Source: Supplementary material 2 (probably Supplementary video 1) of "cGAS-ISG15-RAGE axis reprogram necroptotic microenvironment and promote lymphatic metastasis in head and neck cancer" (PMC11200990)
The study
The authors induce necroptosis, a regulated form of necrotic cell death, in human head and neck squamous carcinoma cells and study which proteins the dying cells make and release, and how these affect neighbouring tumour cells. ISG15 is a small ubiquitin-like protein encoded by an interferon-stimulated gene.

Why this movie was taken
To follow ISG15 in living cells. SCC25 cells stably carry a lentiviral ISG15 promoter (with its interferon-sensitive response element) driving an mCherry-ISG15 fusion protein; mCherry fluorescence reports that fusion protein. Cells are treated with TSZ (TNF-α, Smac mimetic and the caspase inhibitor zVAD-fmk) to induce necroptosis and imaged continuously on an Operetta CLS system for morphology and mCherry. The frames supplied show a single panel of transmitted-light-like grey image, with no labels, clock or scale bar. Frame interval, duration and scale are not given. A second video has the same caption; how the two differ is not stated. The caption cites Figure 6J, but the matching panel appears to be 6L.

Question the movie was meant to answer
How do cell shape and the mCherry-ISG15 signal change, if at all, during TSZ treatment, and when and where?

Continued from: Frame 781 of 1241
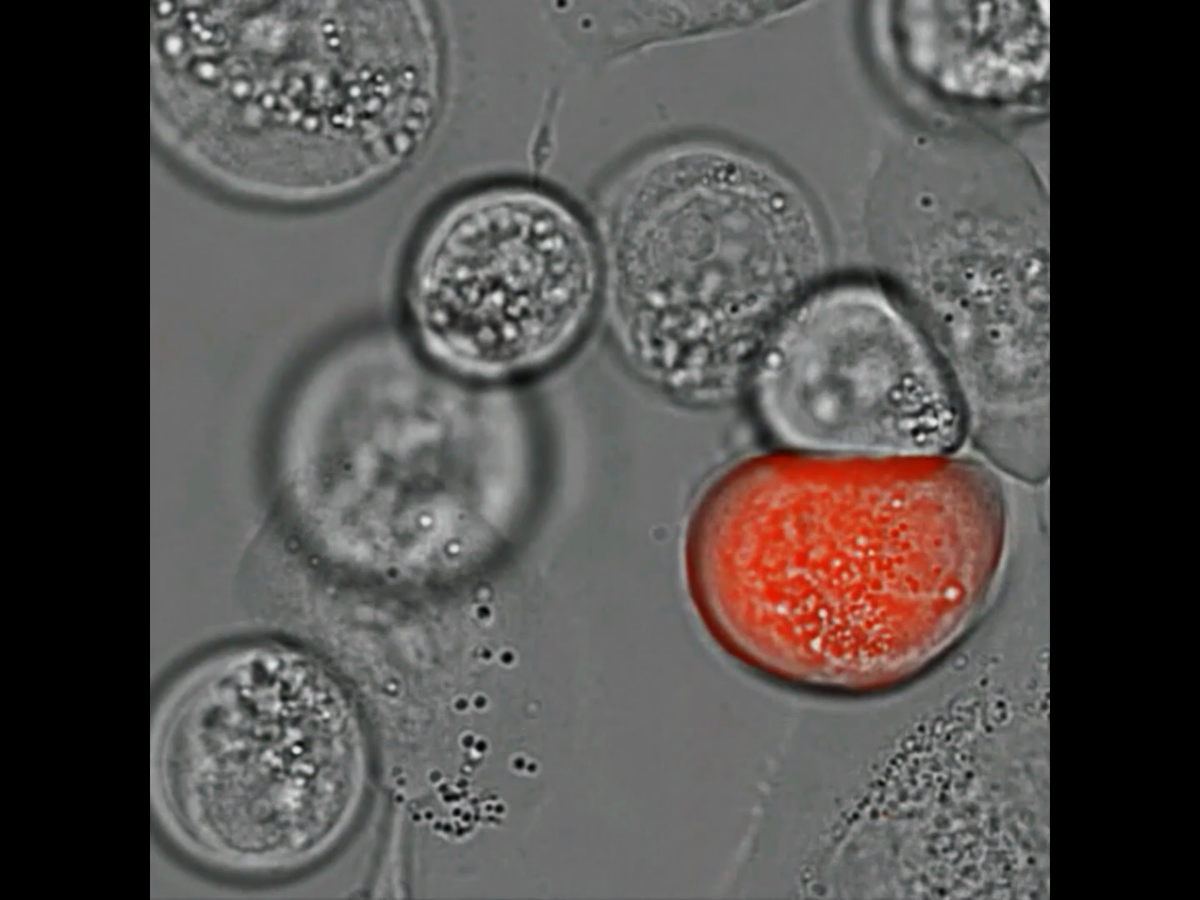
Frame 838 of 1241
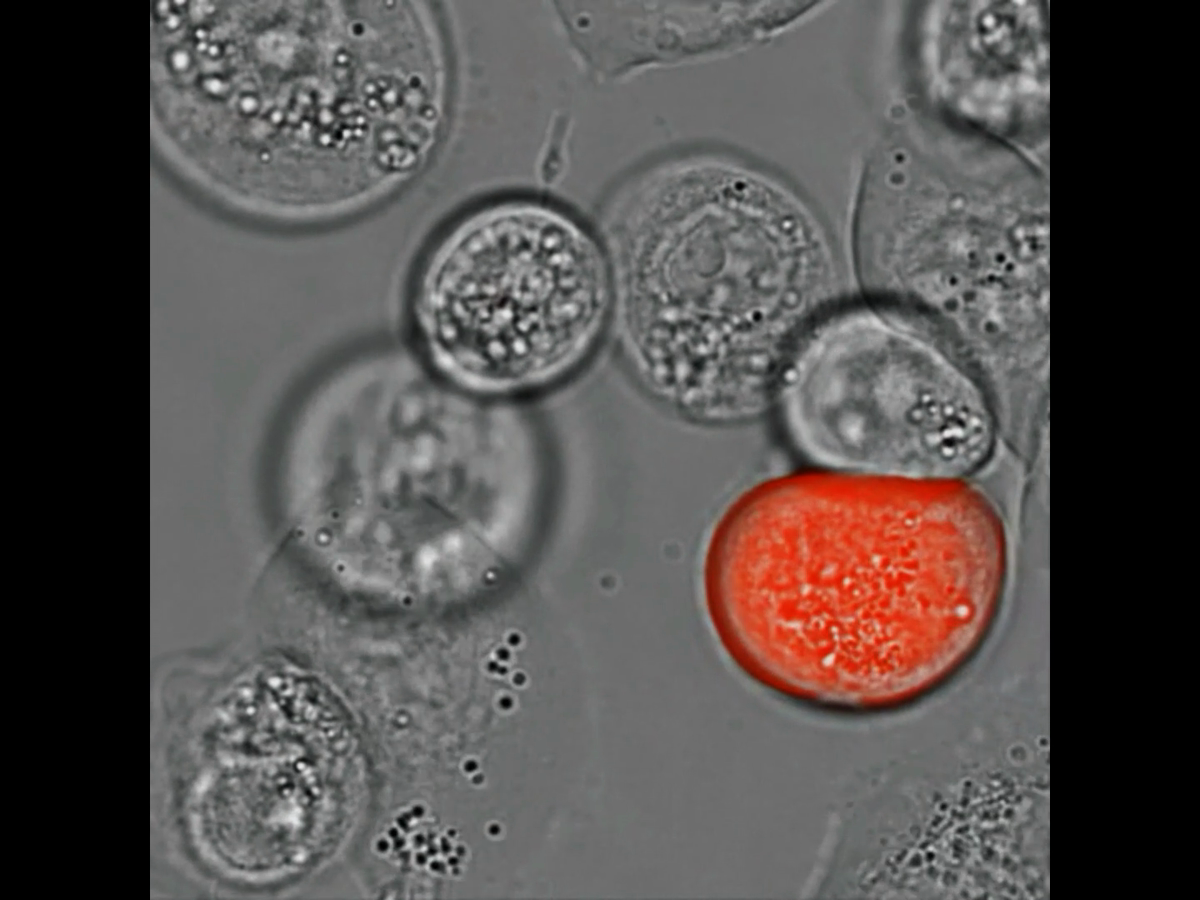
The lower-left cell probably undergoes plasma-membrane failure, the first event in this movie that looks like necroptotic lysis. Between two neighbouring views early in the interval it loses its smooth, steep rim. A low-contrast body remains, with granules beside a more exposed nucleus, inside pale, lobed membrane. Escape of dense cytoplasm through an MLKL-permeabilised membrane would explain this, and nearby cells keep their rims, so focus alone does not. The intact cells also change more than usual at that same moment, as if some time was skipped, so how fast the rim failed is unknown. It then changes little, which favours collapse over a passing change of shape, but no dye confirms permeability. This cell showed no clear mCherry-ISG15 beforehand, so visible reporter is not required for collapse.

The right-hand cell behaves oppositely: its mCherry-ISG15 is about 16% higher after the same jump, then stays nearly level while filling its formerly paler outer flank as the cell rounds further. It thus probably remains sealed, with synthesis and loss now close to balance. Its negative neighbour relaxes from triangular toward oval, and the flat cell below withdraws further, so adhesion continues to weaken locally. The upper-left reporter cell stays small, with only traces of signal.

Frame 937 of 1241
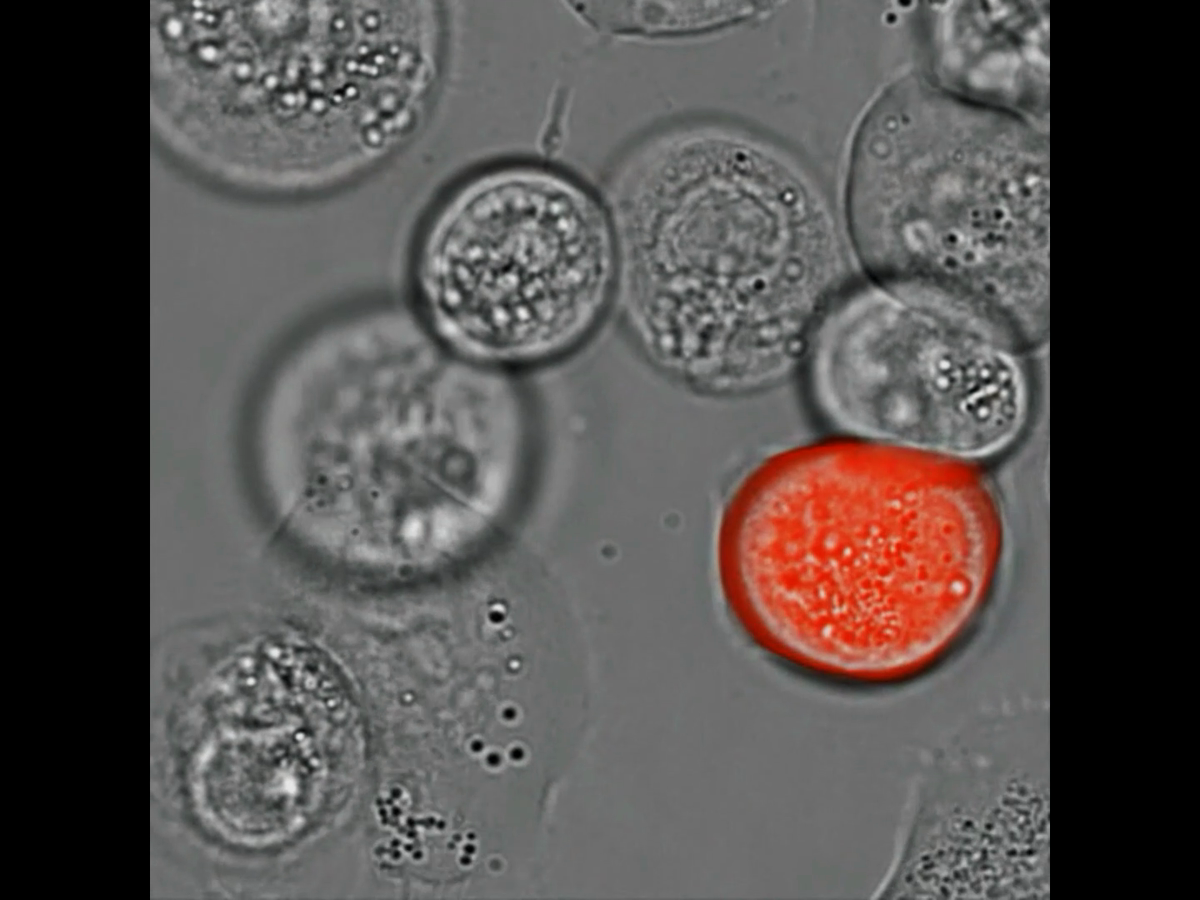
The mCherry-ISG15-rich cell is now mainly holding its fusion protein rather than visibly gaining much more. The signal stays high through its cytoplasm and rim, although near-saturated display could hide further synthesis. Its outline tightens slightly without a sudden loss of diffuse protein, so its membrane probably still retains the protein. The flat contact with its negative neighbour gradually curves and shortens as that cell becomes an oval, consistent with weakening adhesion or cortical tension pulling both toward spheres. The neighbour's interior stays negative.

The formerly angular, thin cell behind them progressively acquires a broad, smooth, steeper edge. Loss of adhesion with rounding, or early necroptotic swelling, could explain this; its contents show no visible escape. The flat cell below withdraws further.

The lower-left cell does not recover its steep rim: its nucleus and granules persist inside a pale envelope, which supports lysis over transient flattening. The adjacent thin cell's droplets keep rearranging, but from this alone active transport cannot be told from passive movement.

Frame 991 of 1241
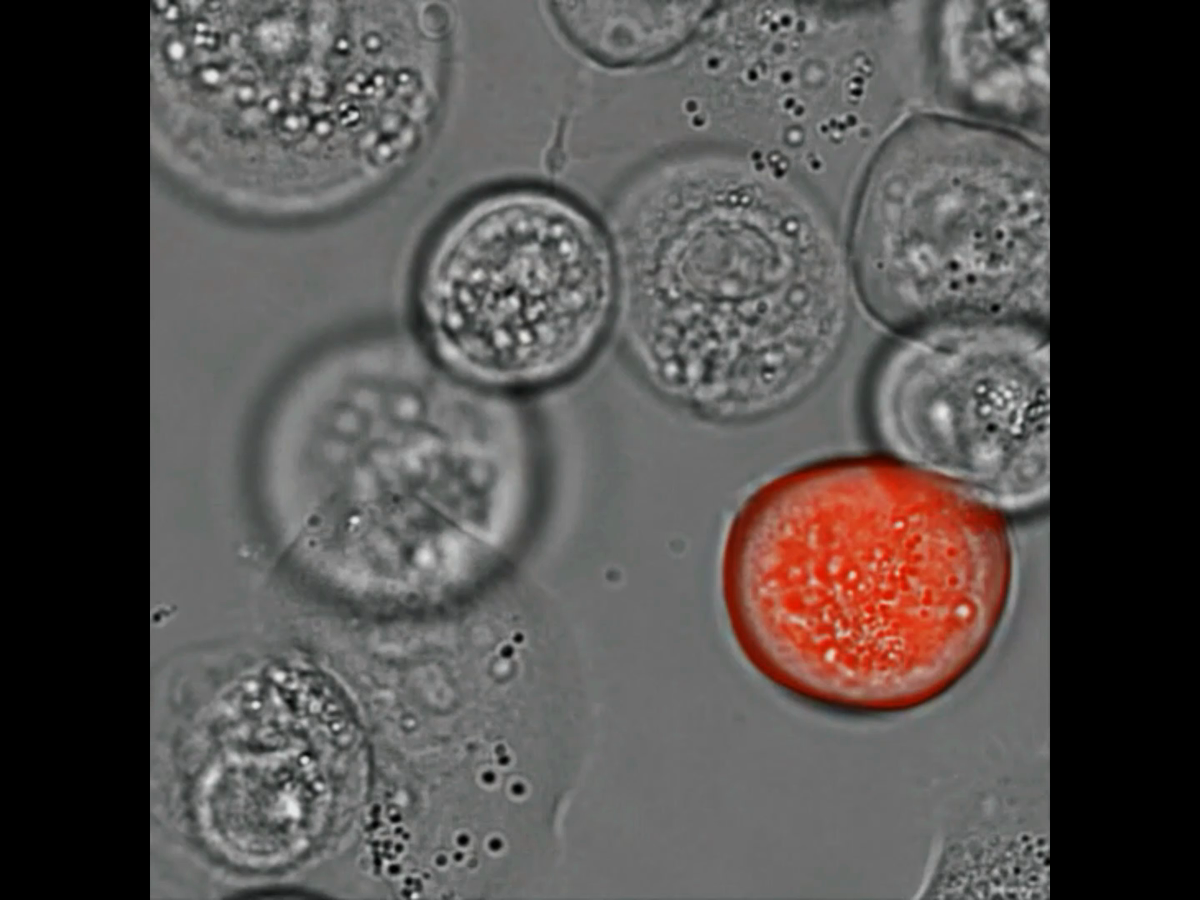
The mCherry-ISG15-rich cell holds its plateau through most of this interval and only near the end begins to lose visible signal. The loss is about a tenth of the total and falls mostly in one step, after which its rim is dimmer and the cytoplasm paler. Intact neighbours also change more than usual at that step, so some time may have been skipped and the true pace of the loss is uncertain. The cell enlarges by only about 5% in outline area, and does so before as well as during the drop, so dilution alone seems insufficient. Reduced synthesis with turnover, bleaching, a focus change or slow leakage through limited membrane damage could each contribute. Its steep edge and most of its diffuse signal remain, which argues against lysis.

The reporter-negative neighbour slides along the reporter cell's upper flank, away from the pale cell, shortening part of their former contact; its interior stays negative, so the lost signal does not visibly pass into it. The cell behind them contracts slightly and its edge darkens and becomes more angular, favouring tension and rounding over the swelling I considered.

At the upper margin, a thin, droplet-rich cell probably extends between its neighbours, suggesting that some motility persists. The collapsed lower-left cell shows no recovery.

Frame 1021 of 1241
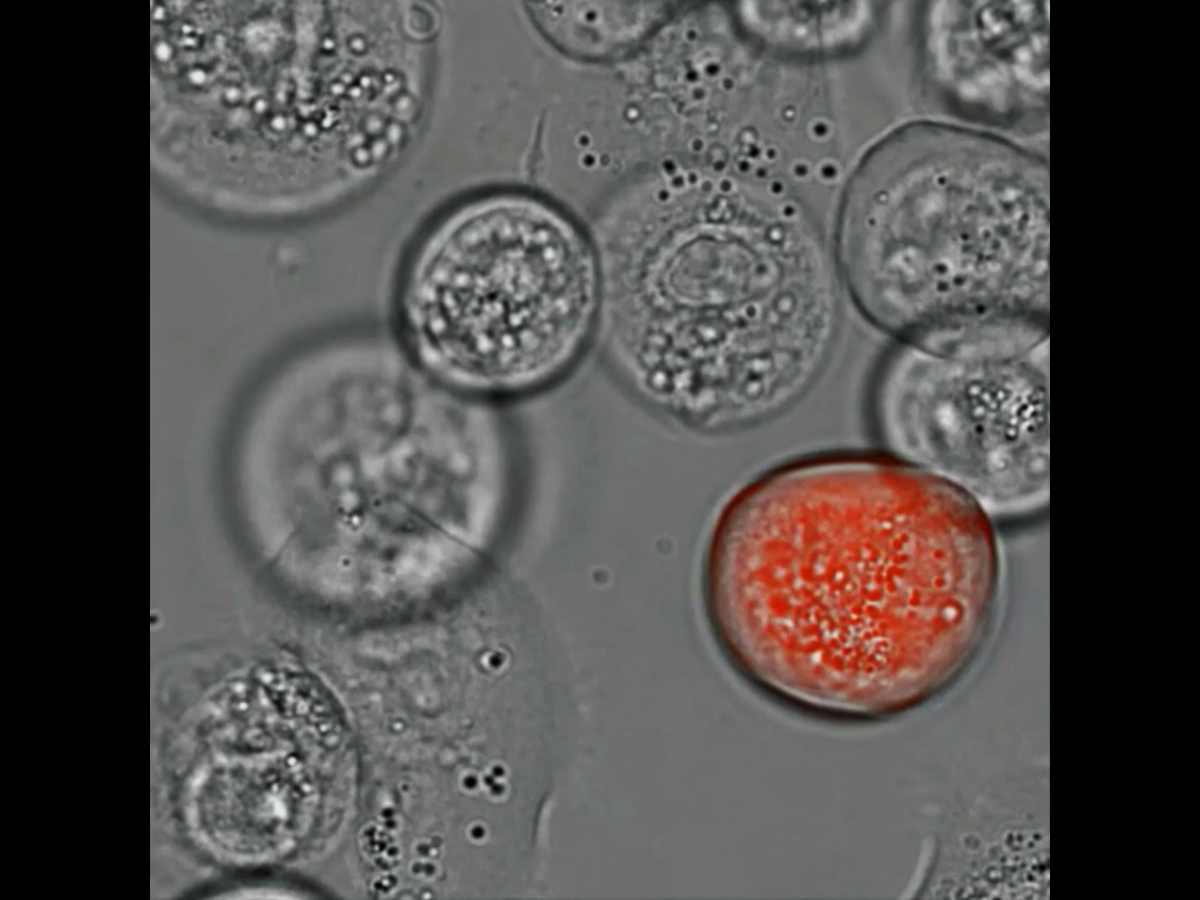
The mCherry-ISG15-rich cell keeps losing visible signal, about a quarter of the total over this interval, but without the collapse of its edge that lysis would bring. Nearly half of that loss falls in one step, at which intact neighbours also change more than usual, so some time may have been skipped; the rest declines gradually and quickens toward the end. Its outer rim fades most and is now largely without signal along the lower flanks, while the thicker, granular centre stays bright. Its diameter barely changes and its edge remains steep, so swelling and dilution do not explain the loss. Reduced synthesis with turnover, bleaching or slow leakage remain possible. The rim may fade first simply because the light path is shortest there.

The cell behind its negative neighbour smooths its angular corner into a curve, and the two now overlap in a lens rather than flattening against each other, suggesting weaker adhesive tension. At the upper margin, the thin cell's droplets disperse toward and across the edge of the pale cell, consistent with further spreading. The blurred sphere's vesicles shift inside a stable outline, from either intracellular movement or slow rolling. The collapsed cell does not recover.

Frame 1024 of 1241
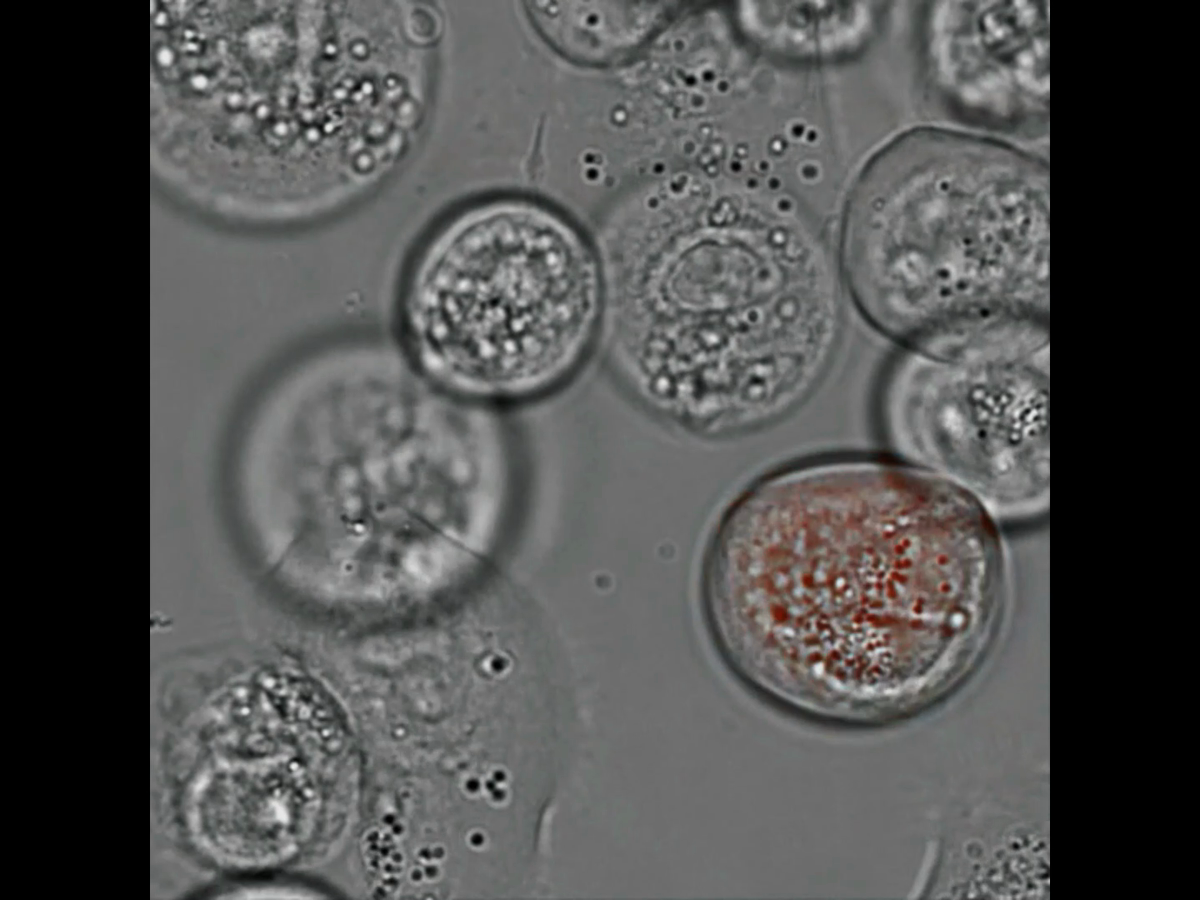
The mCherry-ISG15-rich cell probably undergoes plasma-membrane failure here, and this is the clearest necroptotic lysis so far. After losing about a third of its signal, it loses roughly four-fifths of what remained within about three frames, far faster than its earlier decline or than protein turnover would be expected to act. Its neighbours show no matching jump, so skipped time does not explain the speed. It widens by only a few percent, so dilution cannot explain the loss. Its dark edge thins at the same time, its organelles stand out more sharply, and a pale crescent opens between the granular interior and the lower flank, probably from water entry. These structural changes argue against a reporter-channel dropout alone. MLKL-driven permeabilisation would let both dense cytosol and soluble fusion protein escape.

The remaining signal marks granules and dark edges, which could be trapped protein or residual signal showing best over dark structures. The touching neighbour stays negative and intact, so no uptake is visible; released protein would dilute quickly in the medium. The fading I described earlier may have been limited leakage before this breach, but that is unproven.

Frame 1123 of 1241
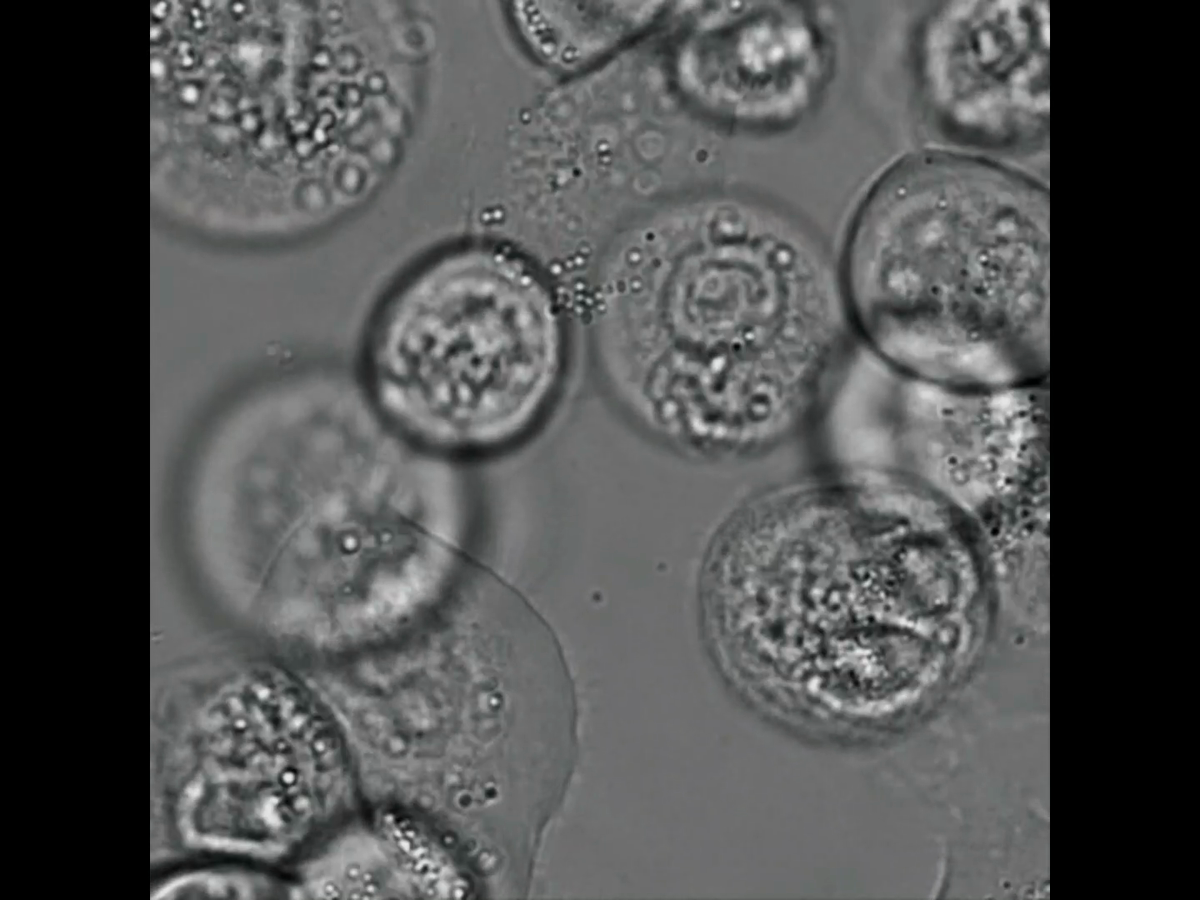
The mCherry-ISG15 cell has finished lysing and is now a corpse, which strongly supports membrane failure. Soon after the breach it loses all visible fusion protein, including the signal over its granules, and its steep rim gives way to a pale, lobed envelope around exposed organelles. The residual signal was therefore probably protein still escaping rather than a stably trapped pool. The body then keeps nearly the same size, shape and internal arrangement, as expected once osmotic and cytoskeletal control is lost. It resembles the lower-left cell, which strengthens the lysis reading there too.

No neighbour gains mCherry, though protein taken up could be too dilute to see. Late in the interval the touching negative cell's own granule cluster shifts to its far side and its body goes out of focus, while a separate granule-rich cell with a thin margin arrives beside the corpse and spreads across that far side. The clear zone left behind is therefore probably the blurred negative cell, lifted or pushed by the arriving cell and by the one overlapping it from above, rather than a swelling cell. The thin cell beneath the blurred sphere keeps a smooth margin, and the upper-margin cell's droplets gather beside the small former reporter cell, so some neighbours probably remain active.

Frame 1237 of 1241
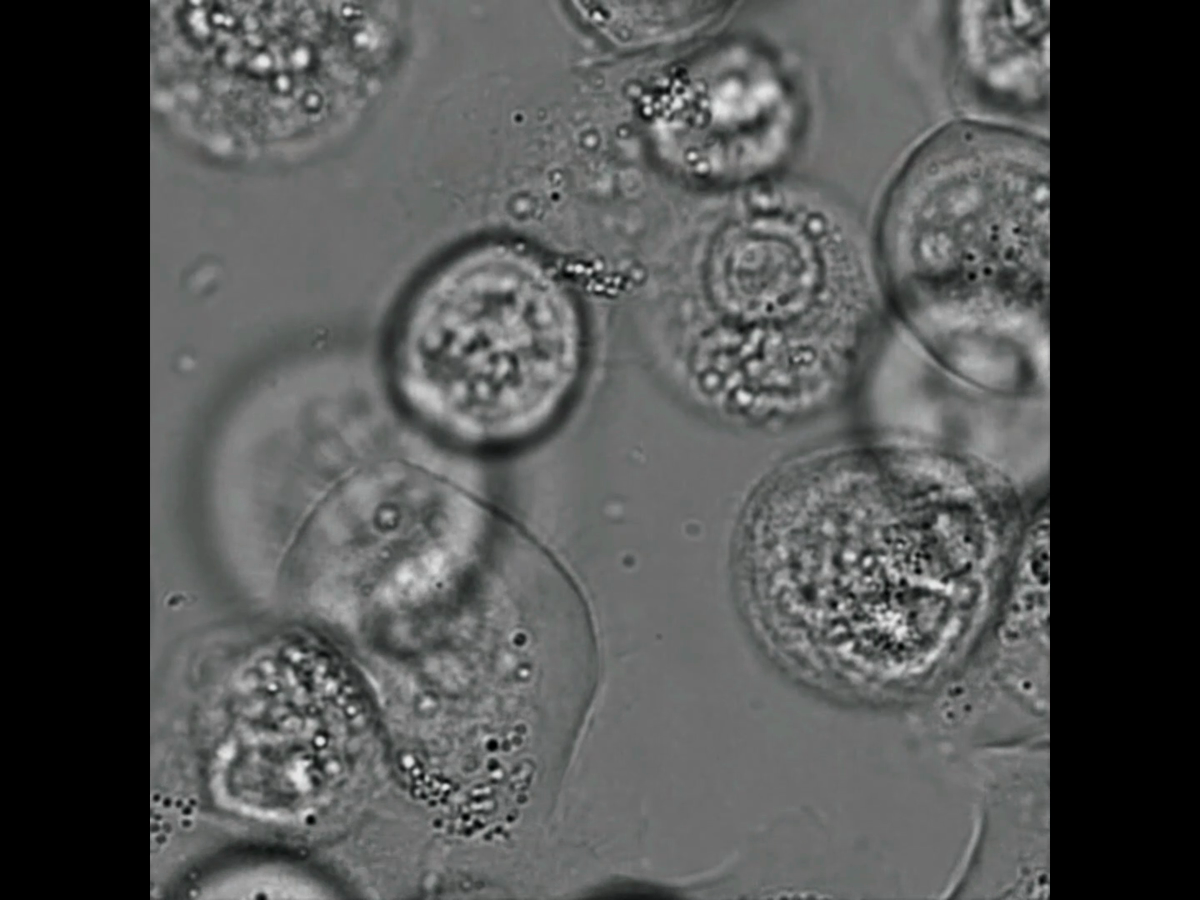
The large upper-left margin cell probably lyses near the end, as a third case of abrupt rim failure. Within about three frames it loses its smooth, clear rim and draws in to a paler, ragged body with exposed granules, while cells nearby keep both their focus and their rims, so a focus change is unlikely. It never showed clear mCherry-ISG15, so again collapse does not need visible reporter; no dye confirms permeability.

The mCherry-ISG15-rich cell stays a corpse: its organelles barely shift inside the pale envelope, with no rim recovery or returning signal. No neighbour shows new mCherry, so this view offers no evidence of uptake or secondary induction.

Cells around it still move. The arriving cell's granules briefly spread over the touching neighbour, then gather into an outlined body that moves along the corpse's flank and leaves the neighbour as a smooth, blurred sphere. Droplets elsewhere collect into tight groups, as over the small cell at the upper margin, which suggests organelle gathering in thin cells. The small former reporter cell keeps its steep rim, and its contents and the pale cell's still shift several times more than the corpse's, although overlying droplets may add a little. Signal loss alone therefore does not mark membrane rupture, and death remains unsynchronised.

